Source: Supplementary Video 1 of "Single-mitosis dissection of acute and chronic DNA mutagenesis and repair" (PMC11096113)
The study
The authors place single cells of a nonadherent mouse line in separate small wells (pens) of a microfluidic chip, separate the two sister cells after one division, grow each into a colony and sequence the genomes, to study mutations from ultraviolet light and from reactive oxygen species.

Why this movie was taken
It illustrates the cell-handling method. The cells are PF1, a clone of mouse P388D1 cells carrying the FastFUCCI cell cycle reporter, on a Phenomex Lightning chip. The platform uses light to activate a silicon membrane; the projected light patterns are called light cages. The view is a single greyscale panel with no fluorescence colours shown, so the reporter is not read here. The printed clock runs from 0 to 58.448 s. No scale bar is visible. It is not stated whether these cells were UV-treated, or whether this is initial penning or the separation of sisters.

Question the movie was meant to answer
What happens to individual cells when light cages are applied, and where are they before and after?

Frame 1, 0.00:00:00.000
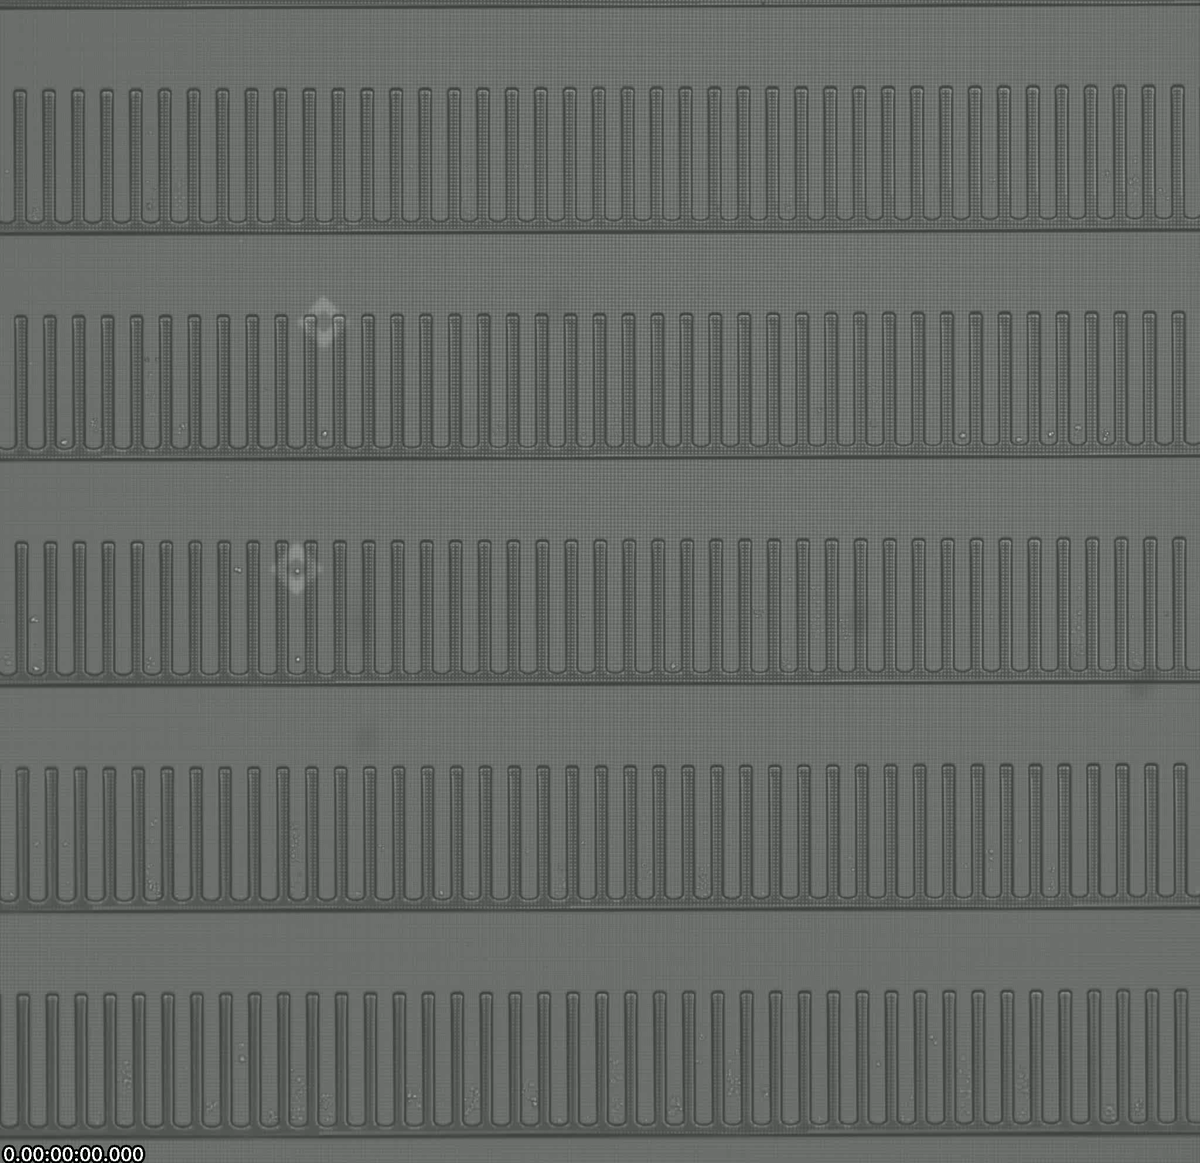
PF1 cells are nonadherent mouse P388D1 derivatives, so no firm attachment to the substrate should hold them against a gentle force. Each pen opens at one end into a shared flow channel and is closed at the other, which keeps a cell and its descendants apart from their neighbours. On optoelectronic chips like this, projected light makes the silicon locally conductive. The resulting uneven electric field polarises a cell and typically pushes it away from the lit pattern, so a ring of light can trap a cell and carry it as the ring moves. That lets sisters be parted after one mitosis and grown into separate colonies, so that mutations can be assigned to each sister's genome. The movie tests the handling step: whether a chosen cell follows its cage while others stay put.

Two cages are already on. In one pen, a small round cell sits inside the cage near the mouth while a second cell rests uncaged near the closed end. They could be sisters, but their origin isn't shown. The other cage straddles a neighbouring row's pen mouth with no clear cell inside, while one cell lies deep in that pen. Most pens look empty; a few hold round cells or granular clumps, probably debris or dying cells. Transmitted light shows neither cell cycle phase nor DNA damage.

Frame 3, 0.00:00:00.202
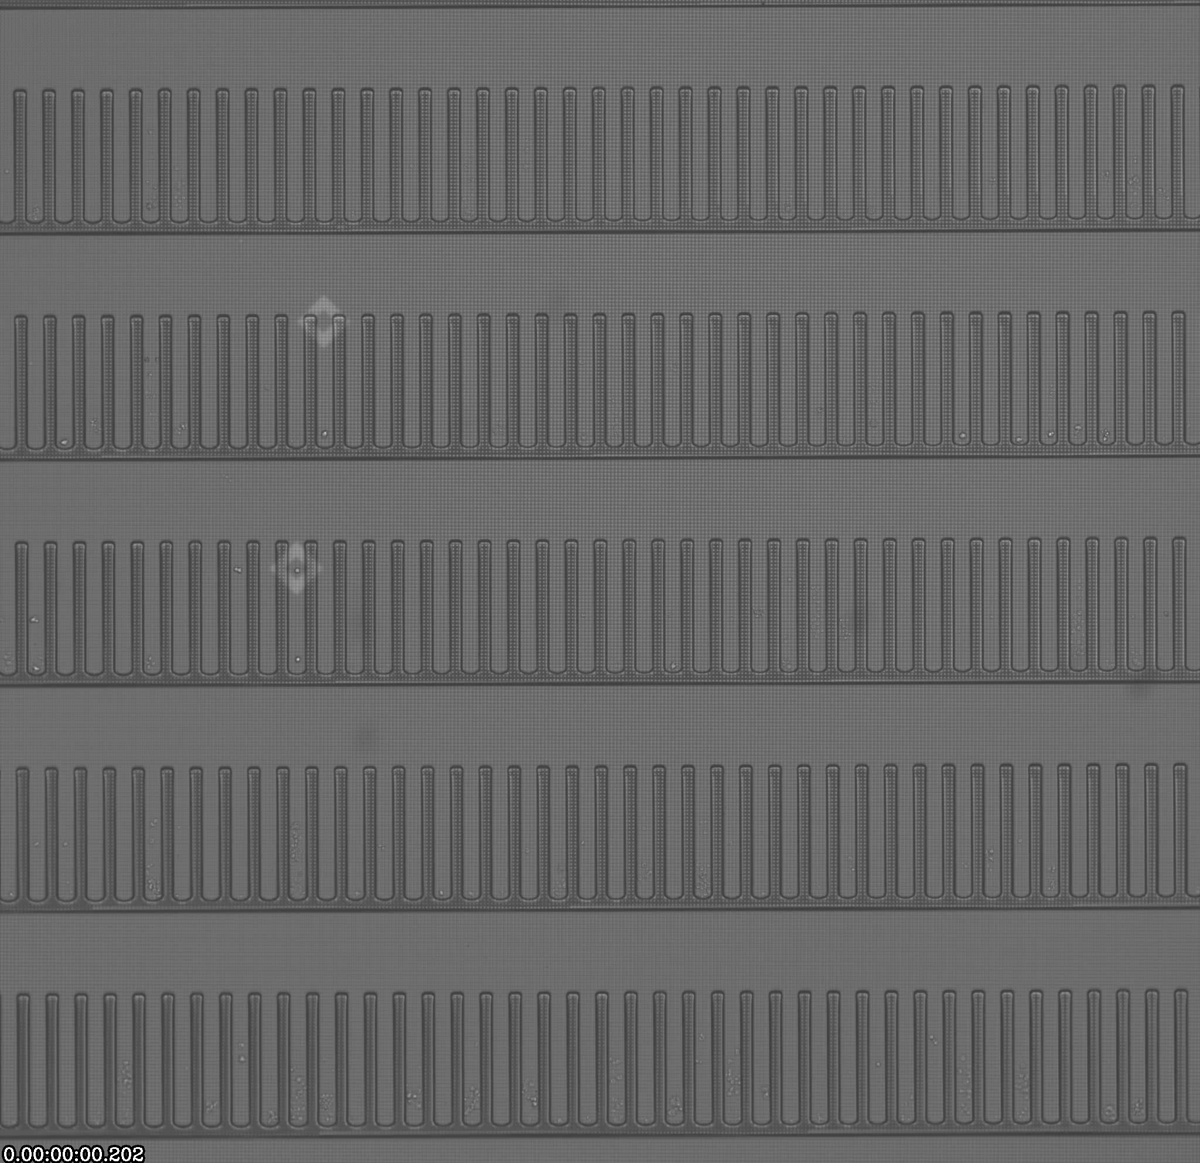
The light cages have already started to move, and the caged PF1 cell appears to creep with its own. In 0.2 s both cages shift outward, toward the channel, by about 0.4% of a pen's length. The caged cell moves about as far, roughly a tenth of its own diameter, which is almost too little to see by eye. Its possible sister near the closed end and the cell deep in the neighbouring row's pen hold still.

The stillness of the uncaged cells gives a short baseline: no fast flow sweeps through the pens, and a cell this large should barely diffuse in a fifth of a second. A shift this small is a weak test of the trap by itself. If the caged cell keeps pace with its pattern over many times its own size while the uncaged one stays behind, the light-driven force would be the likeliest cause.

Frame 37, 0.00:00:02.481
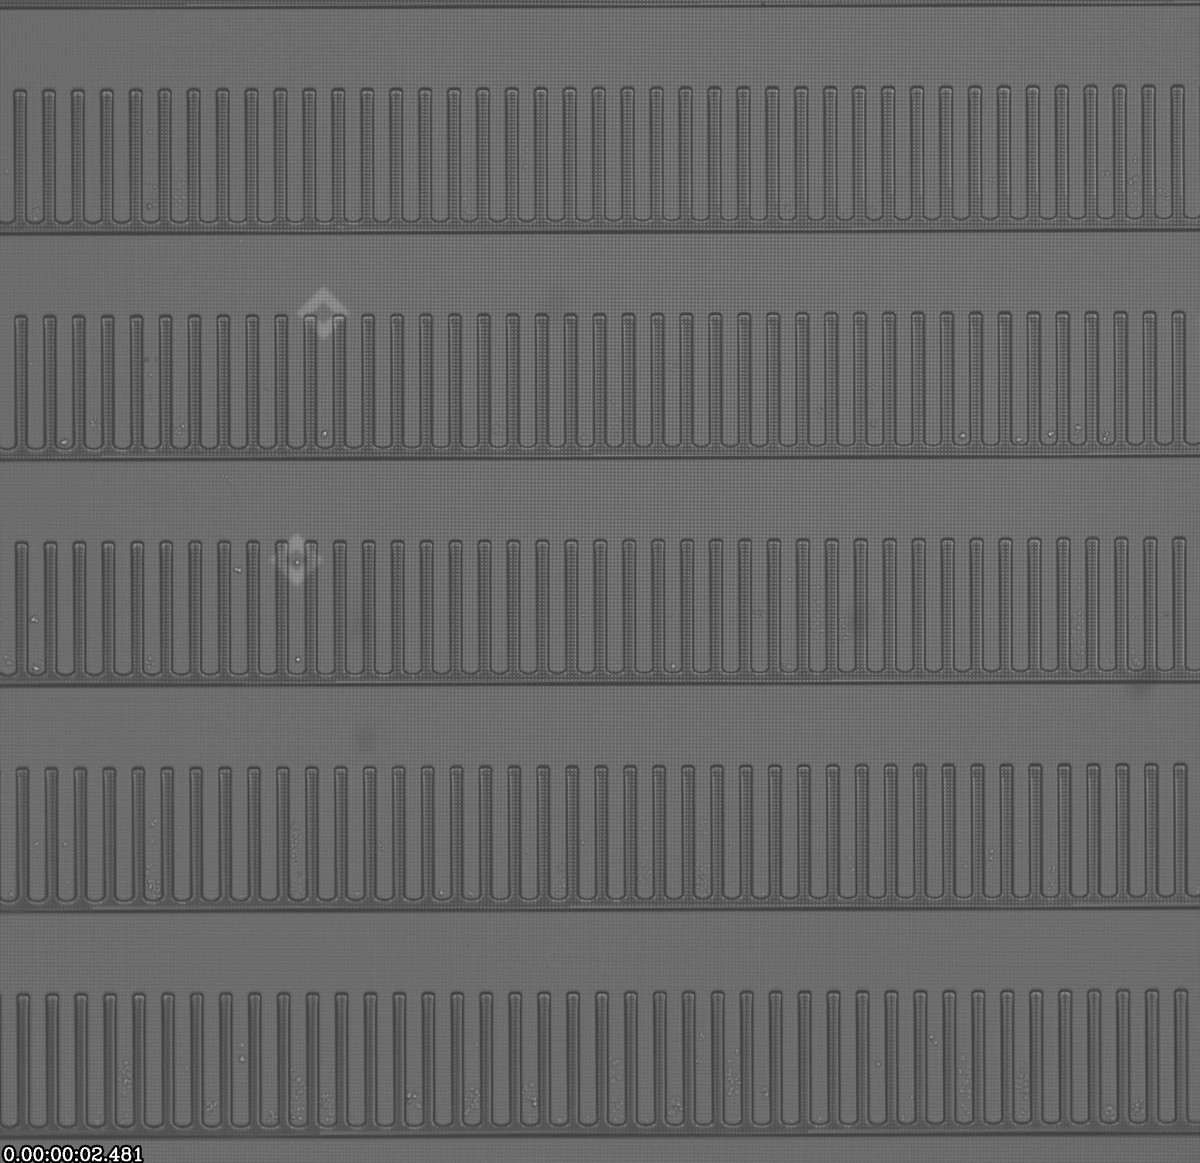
The caged PF1 cell is being carried toward its pen mouth. It advances with its light cage by about 6% of the pen's length over about 2.3 s, slightly more than its own diameter, in a slow, steady creep. Its possible sister near the closed end of the same pen does not visibly move, and neither do the uncaged cells in nearby pens. Flow or stage drift should have shifted neighbours too, so the movement fits a local, light-driven force. The cell probably advances because the trailing wall of the cage repels it, and its lack of firm adhesion lets it slide.

Outward travel suggests that this cell is being taken out of the pen rather than loaded, as separating sisters would require, though their kinship remains unproven. The neighbouring row's cage also moves outward but still holds no clear cell. The cell deep in that pen stays behind, so a cage passing near the mouth does not visibly disturb it.

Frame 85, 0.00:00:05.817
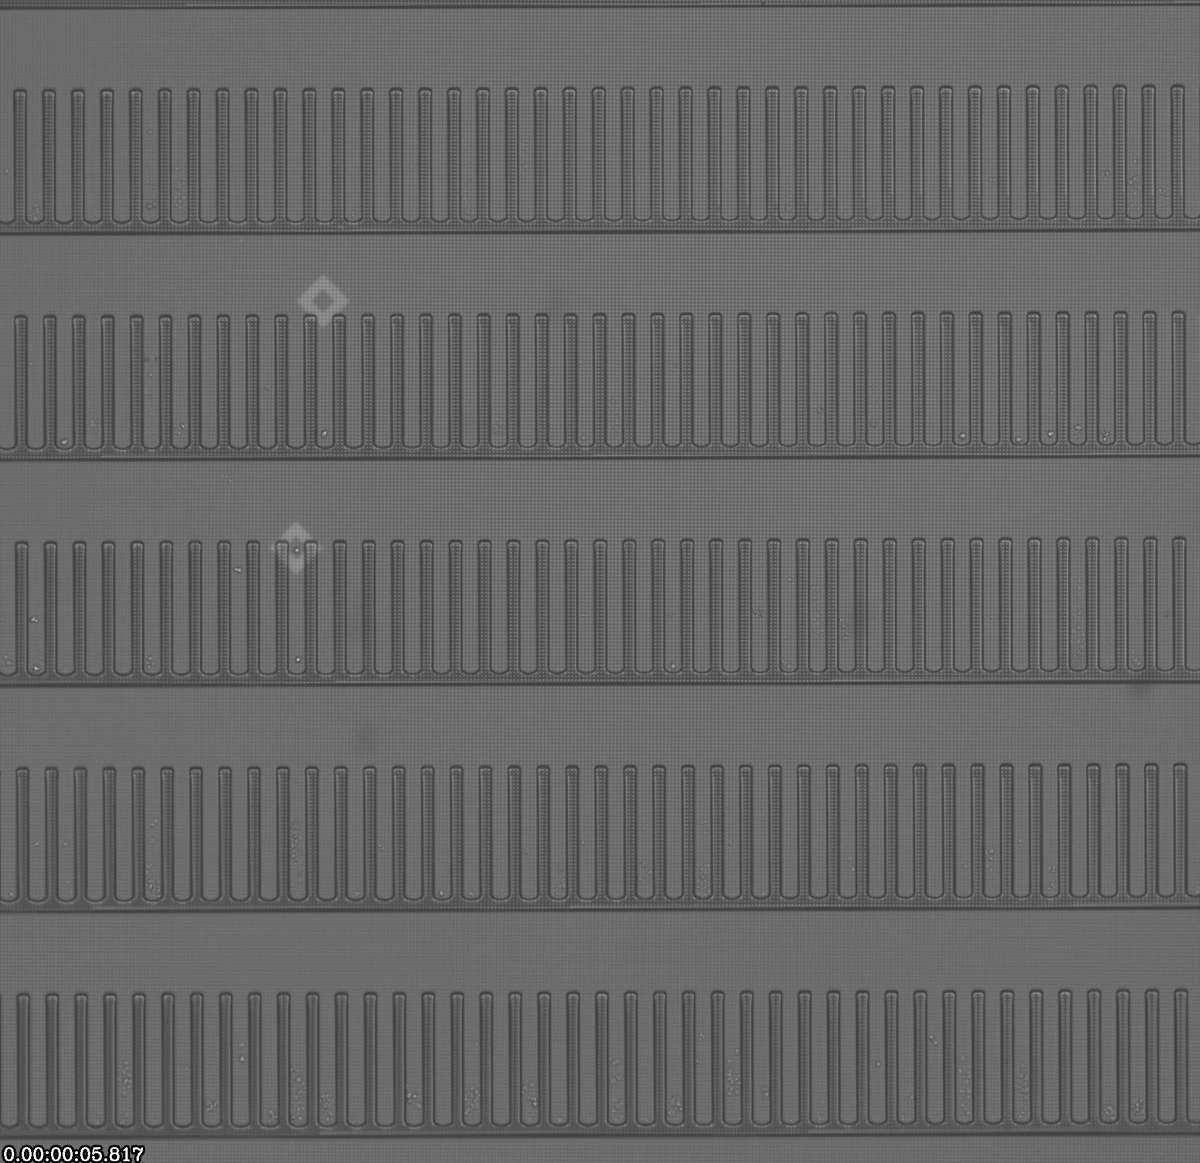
The caged PF1 cell keeps moving outward and has almost reached its pen mouth, having covered roughly another 8% of the pen's length in 3.3 s, more than its own diameter. It holds nearly the same position within the cage throughout, so the light-driven force appears to match the fluid drag on the cell at this speed. A cell that adhered firmly would be expected to stick or slip behind. It stays round at this resolution, though that cannot reveal subtler stress from the field.

Its possible sister remains near the closed end, outside the cage's reach. If the two are sisters, this would leave one cell in the original pen as founder of its own colony.

The neighbouring row's cage is now mostly in the channel, still without a visible cell, and the cell deep in that pen has not moved. Perhaps its target was missed or lost earlier, so cage movement alone does not prove that a cell has been transferred.

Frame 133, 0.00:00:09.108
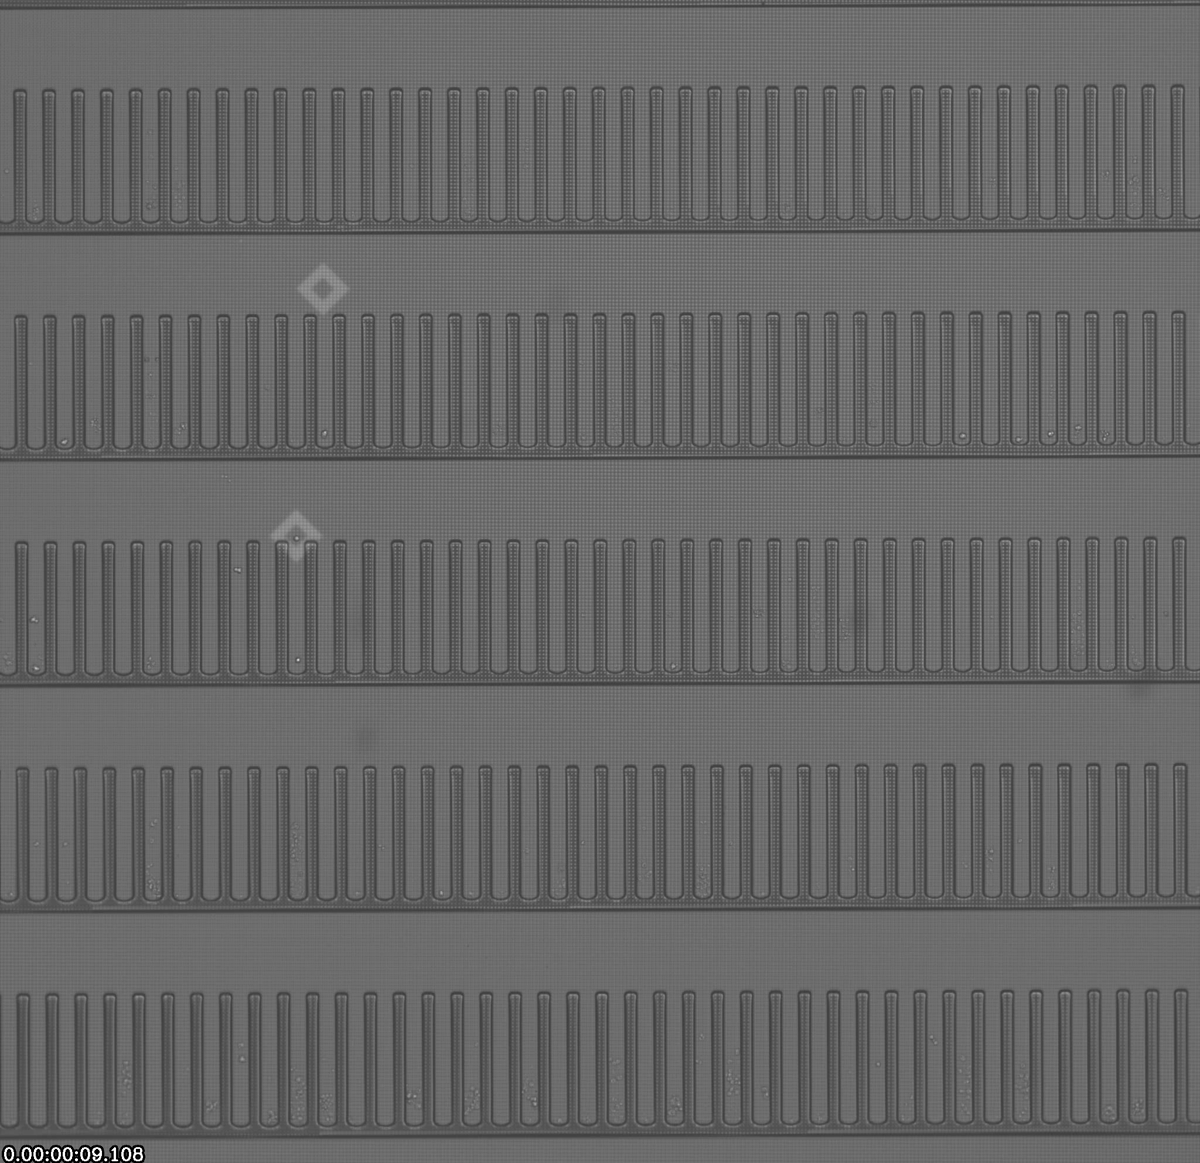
The caged PF1 cell has just crossed its pen mouth, drawing level with and slightly past the ends of the side walls. It covered about another tenth of the pen's length in 3.3 s, close to its earlier pace and still near the middle of its cage. The lack of a visible pause or jump at the mouth suggests that neither adhesion nor the opening holds it back.

Leaving the pen changes what confines the cell: the walls could have helped keep it in line, but in the channel the light-driven force must do so on all sides. The cell has not veered sideways, so any channel flow here is probably weak or halted, though it has only begun to emerge.

Its possible sister stays near the closed end, so the two are now separated by almost the whole pen. The other cage, fully in the channel, still shows no cell, while the cell deep in that pen stays put.

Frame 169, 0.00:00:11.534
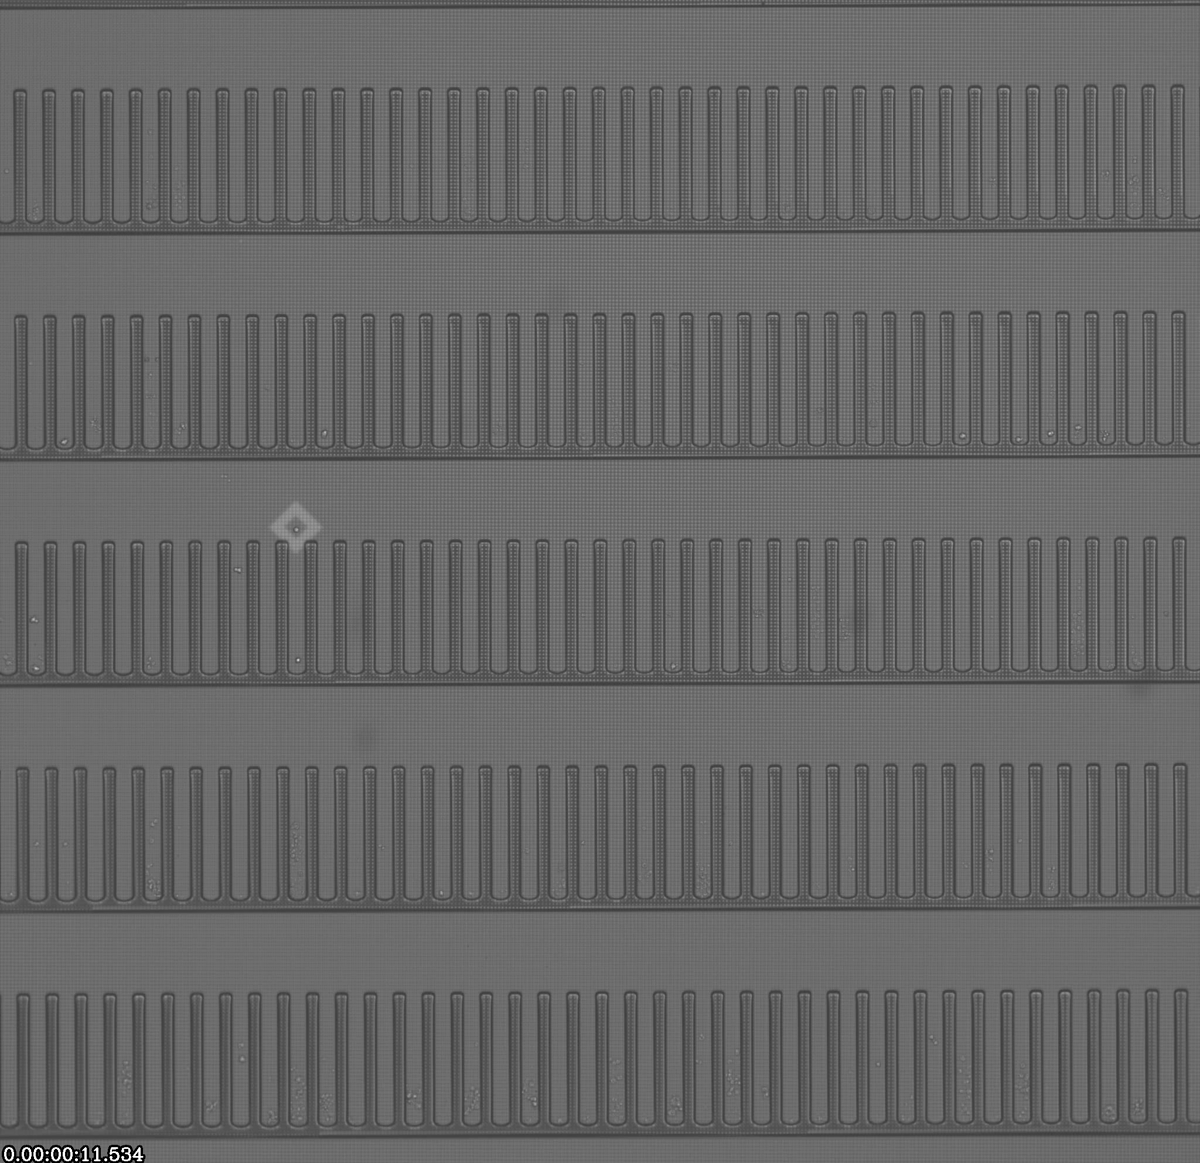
The caged PF1 cell is now in the channel, its centre nearly two cell diameters beyond its pen's side walls, and the light-driven force alone is probably steering it. It advanced about another 6-7% of the pen's length in 2.4 s, at the same pace as inside the pen, without visibly drifting sideways. Leaving the walls neither slowed nor sped the cell, so the cage's speed rather than wall drag appears to set its pace. The cell rides slightly behind the cage's centre, as expected if fluid drag holds it back until repulsion from the trailing wall balances it.

The neighbouring row's cage switched off at about 11 s, and no cell is visible where it had been. This strengthens the reading that it carried nothing: a live cell released there should have stayed in view in such still fluid. The cell deep in that pen remains where it began, so that pen was not visibly altered. The caged cell's possible sister also stays put near the closed end.

